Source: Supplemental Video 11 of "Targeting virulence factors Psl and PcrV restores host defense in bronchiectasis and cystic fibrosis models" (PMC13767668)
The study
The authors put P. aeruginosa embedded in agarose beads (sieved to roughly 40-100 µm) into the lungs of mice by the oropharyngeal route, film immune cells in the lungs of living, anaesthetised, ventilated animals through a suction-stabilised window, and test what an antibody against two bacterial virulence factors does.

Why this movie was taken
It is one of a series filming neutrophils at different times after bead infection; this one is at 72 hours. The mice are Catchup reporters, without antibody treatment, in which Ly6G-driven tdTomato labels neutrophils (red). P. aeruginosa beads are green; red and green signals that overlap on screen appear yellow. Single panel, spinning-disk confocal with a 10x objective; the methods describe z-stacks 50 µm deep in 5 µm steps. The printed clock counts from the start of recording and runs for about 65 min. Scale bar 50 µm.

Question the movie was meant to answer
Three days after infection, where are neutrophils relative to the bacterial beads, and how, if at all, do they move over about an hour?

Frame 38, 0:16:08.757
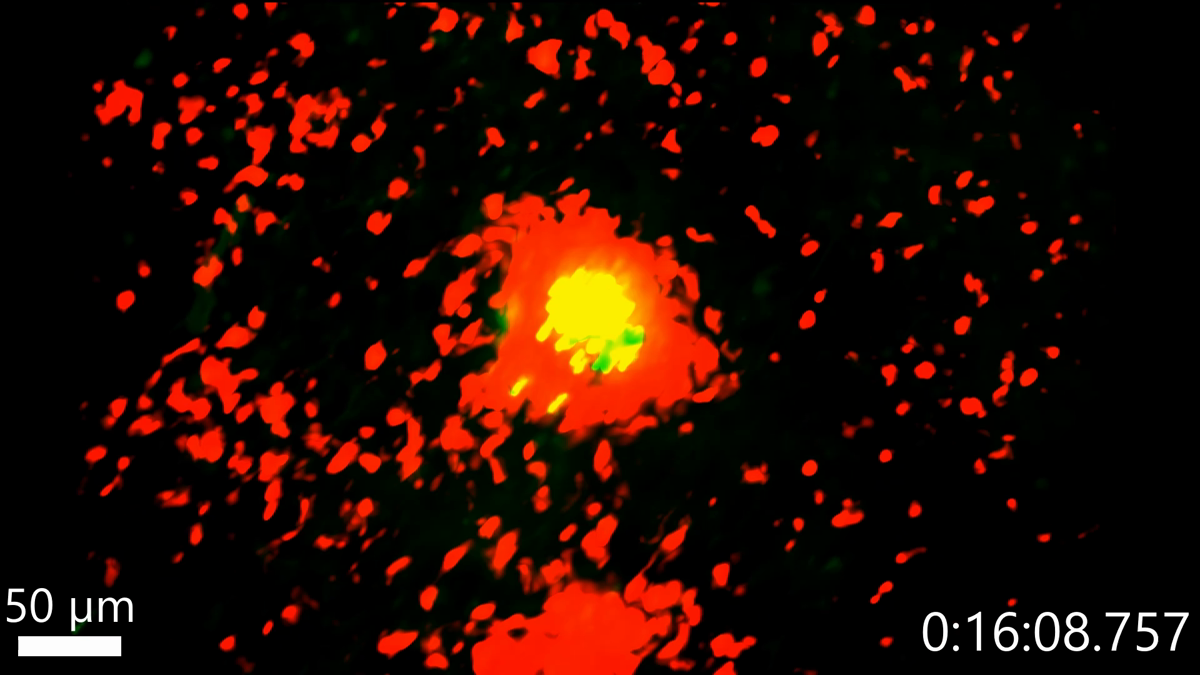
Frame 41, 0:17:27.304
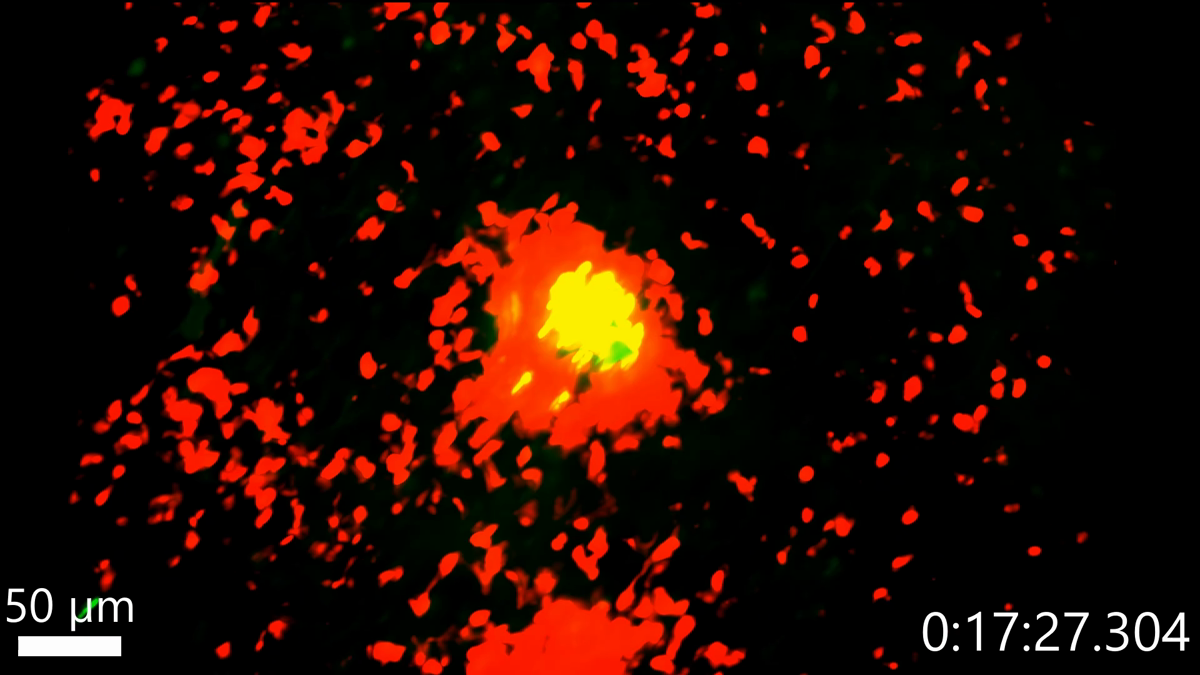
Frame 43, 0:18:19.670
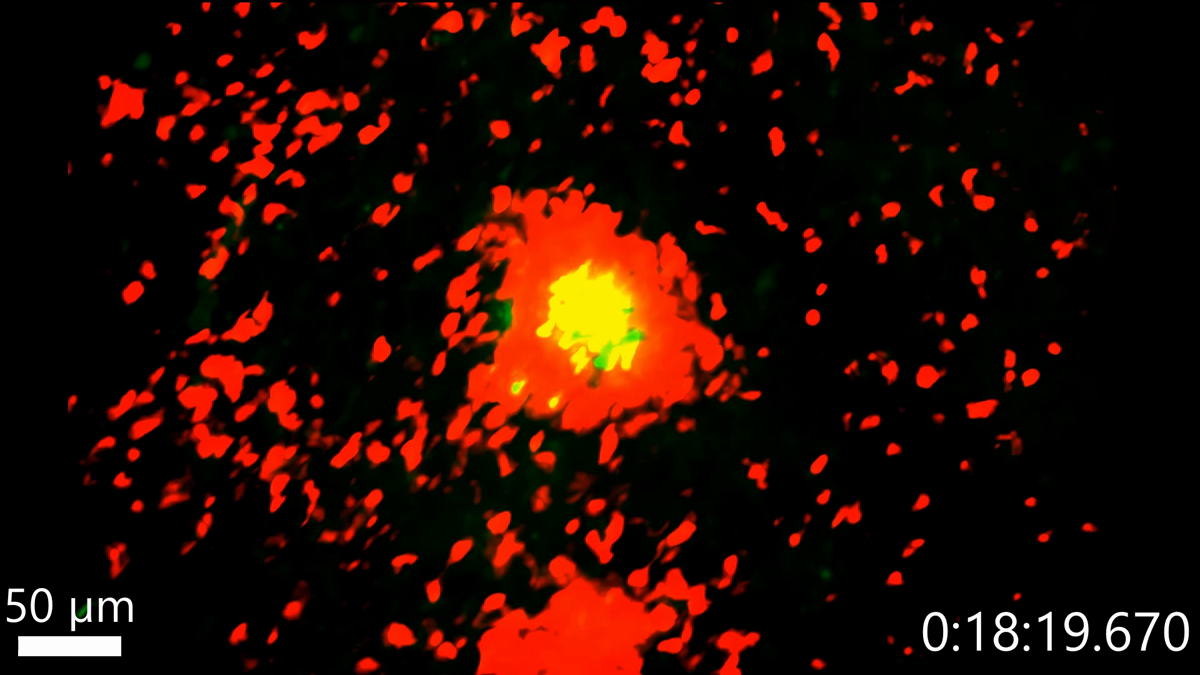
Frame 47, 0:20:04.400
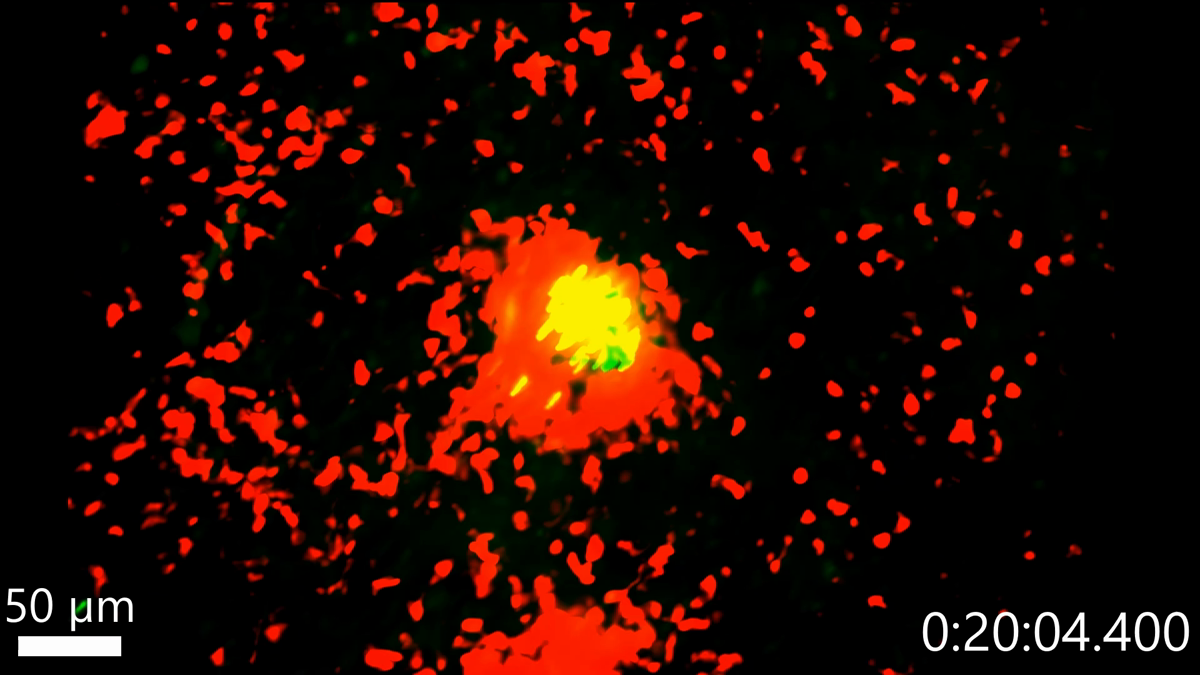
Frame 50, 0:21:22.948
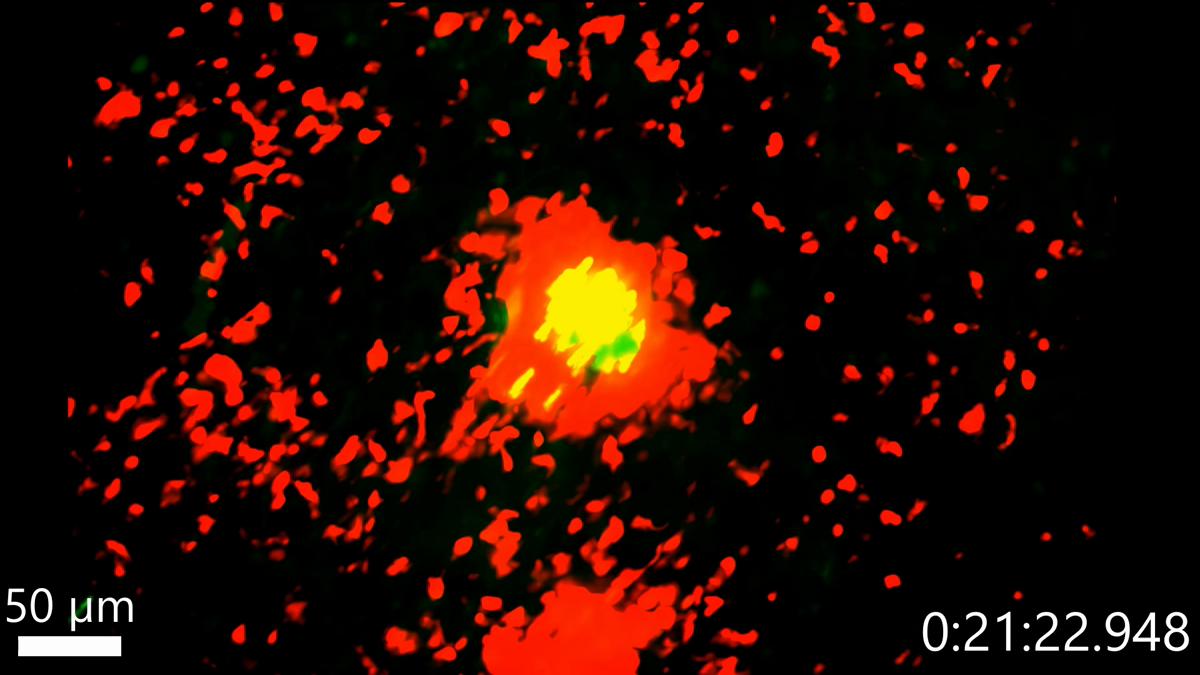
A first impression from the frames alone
A persistent pocket holding neither neutrophils nor bright bacteria, which precedes and borders the uncovered patch. A dark notch is visible under the core by about 0:15, when little of the core is uncovered. It recurs through lung movements, sliding with the neutrophils, and is a broad dark pocket by 0:51-1:03. The uncovered patch later enlarges next to it. Inside such a packed mass, an empty pocket could be bacteria-free agarose, fluid, lysed neutrophils that lost tdTomato, extracellular DNA, or unlabelled cells such as macrophages. The notes use it as evidence of a gap but do not explain what fills it.

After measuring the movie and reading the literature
Gap among neutrophils appears as the picture fades
In one film of one bacterial bead, a small dark hole does appear in the packed neutrophils, but it is one end of the same opening that exposes the bacteria and it deepens while the whole picture fades, so the film cannot show whether neutrophils really left or the picture just dimmed over a thin spot.

Limits first: this is one bead in one film, red is clipped on screen, and no depth planes or DNA, agarose or macrophage labels exist. The cause of the gap and its contents are therefore untested.

Three days after bead infection, a neutrophil mass surrounds a bacterial core. The first reader described a dark pocket under the core that holds neither neutrophils nor bacteria and precedes uncovering of the core.

The dark area is real in the pixels. At 50 px or more it is in 0 of 14 distinct frames before frame 34, 49 of 52 afterwards and 21 of 21 after 45 minutes. It reaches roughly 13 um across and is not explained by streaking.

Two parts of the description fail. In 0 of 9 threshold pairs did the pocket come before the green uncovered patch. And it is not separate: with the neutrophils held still there is a single red-free cleft. As the core slides relative to it, the dark part shrinks and the green part grows, while the total is steadier. The sliding may be depth parallax or sequential colour acquisition (inference). 'Empty' also overstates it: red there dims gradually and lingers for most of the hour, and its green is ordinary halo.

Why does it open? The picture dims in both colours, and red coverage outside the mass more than halves. A pure fade applied to a frame of the 24 h movie gives similar losses inside and outside the mass. The late mass is almost a subset of the early mass, unlike the 24 h mass, which gained area. Fading or focus drift over a thin spot is therefore my leading account, at about 55%.

The evidence against it is substantial. Loss falls with depth and then rises again, because one interior patch, this cleft, holds nearly all the deep loss. A second mass without visible bacteria did not gain gaps in a weak measure, and the brightest cells stayed saturated. Real local loosening stays at about 35%.

Of two comparable movies, neither shows such an opening; there is no second 72 h neutrophil film. The passages read in the source report only that neutrophils still colocalize with beads at day 3. Figure 5D could not be opened. The nearest idea in a paper I opened is the NET 'death zone' around ocular biofilm, which this film cannot test. The raw, unclipped stack, corrected for fading and viewed plane by plane, would decide.

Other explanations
1) Real local loosening: neutrophils leave or retract from one sector, exposing bead and edge; about 35%. For: one dominant deep patch, largest late opening (4,016 px, next 1,134), coherent with uncovering. Against: whole-picture dimming in both channels, almost no new red outside the early outline.
2) A distinct filled compartment (bacteria-free agarose, fluid, unlabelled macrophages, lysed neutrophils, extracellular DNA); about 8%. Nothing labels these, so untested. Against: no separate boundary, residual red, green equal to ordinary halo. It could coexist with rival 1.
3) Motion blur or lung position alone; about 2%. Position governs how dark the cleft looks, but it is present in 21 of 21 frames after 45 min.

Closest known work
PMC6963930 (opened by passages) is nearest: a review saying neutrophils approach but cannot penetrate P. aeruginosa biofilms and release NETs, building a 'death zone' around them (cites Thanabalasuriar 2019, ocular biofilm, not opened). Same: neutrophils around a P. aeruginosa aggregate. Different: eye, DNA-based layer; here lung, a one-sided cleft, no DNA label. PMC13767668 (source, opened by passages): envelopment and colocalization, no gap in passages read. PMC10777075 (not opened, search summary only): late swarm dynamics in vitro. PMC7871415 (not opened, search summary only): photobleaching affects intensity and segmentation over time. Left as new: only an unproven one-sided opening in one cluster within one hour.

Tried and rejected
Motion blur as cause: rejected. Pocket before uncovering: rejected, 0 of 9 threshold pairs. Distinct green content: rejected, matches halo. Simple edge erosion by fading: rejected as the full account, because loss rises again in the interior. First red-frame gap measure (components not touching the border) failed once the cleft opened outward; replaced by a fixed window. Second, bacteria-free mass as control: closed-hull gap fraction did not rise (0.085, 0.086, 0.043, 0.048) while the bead mass went 0.056 to 0.092. This goes against uniform fading, though that mass is cut by the frame edge and so weak; small shifting holes are visible in it. Green level inside saturated far cells as a fading gauge: 31, 27, 28, no clear fall, but clipped and so uninformative.

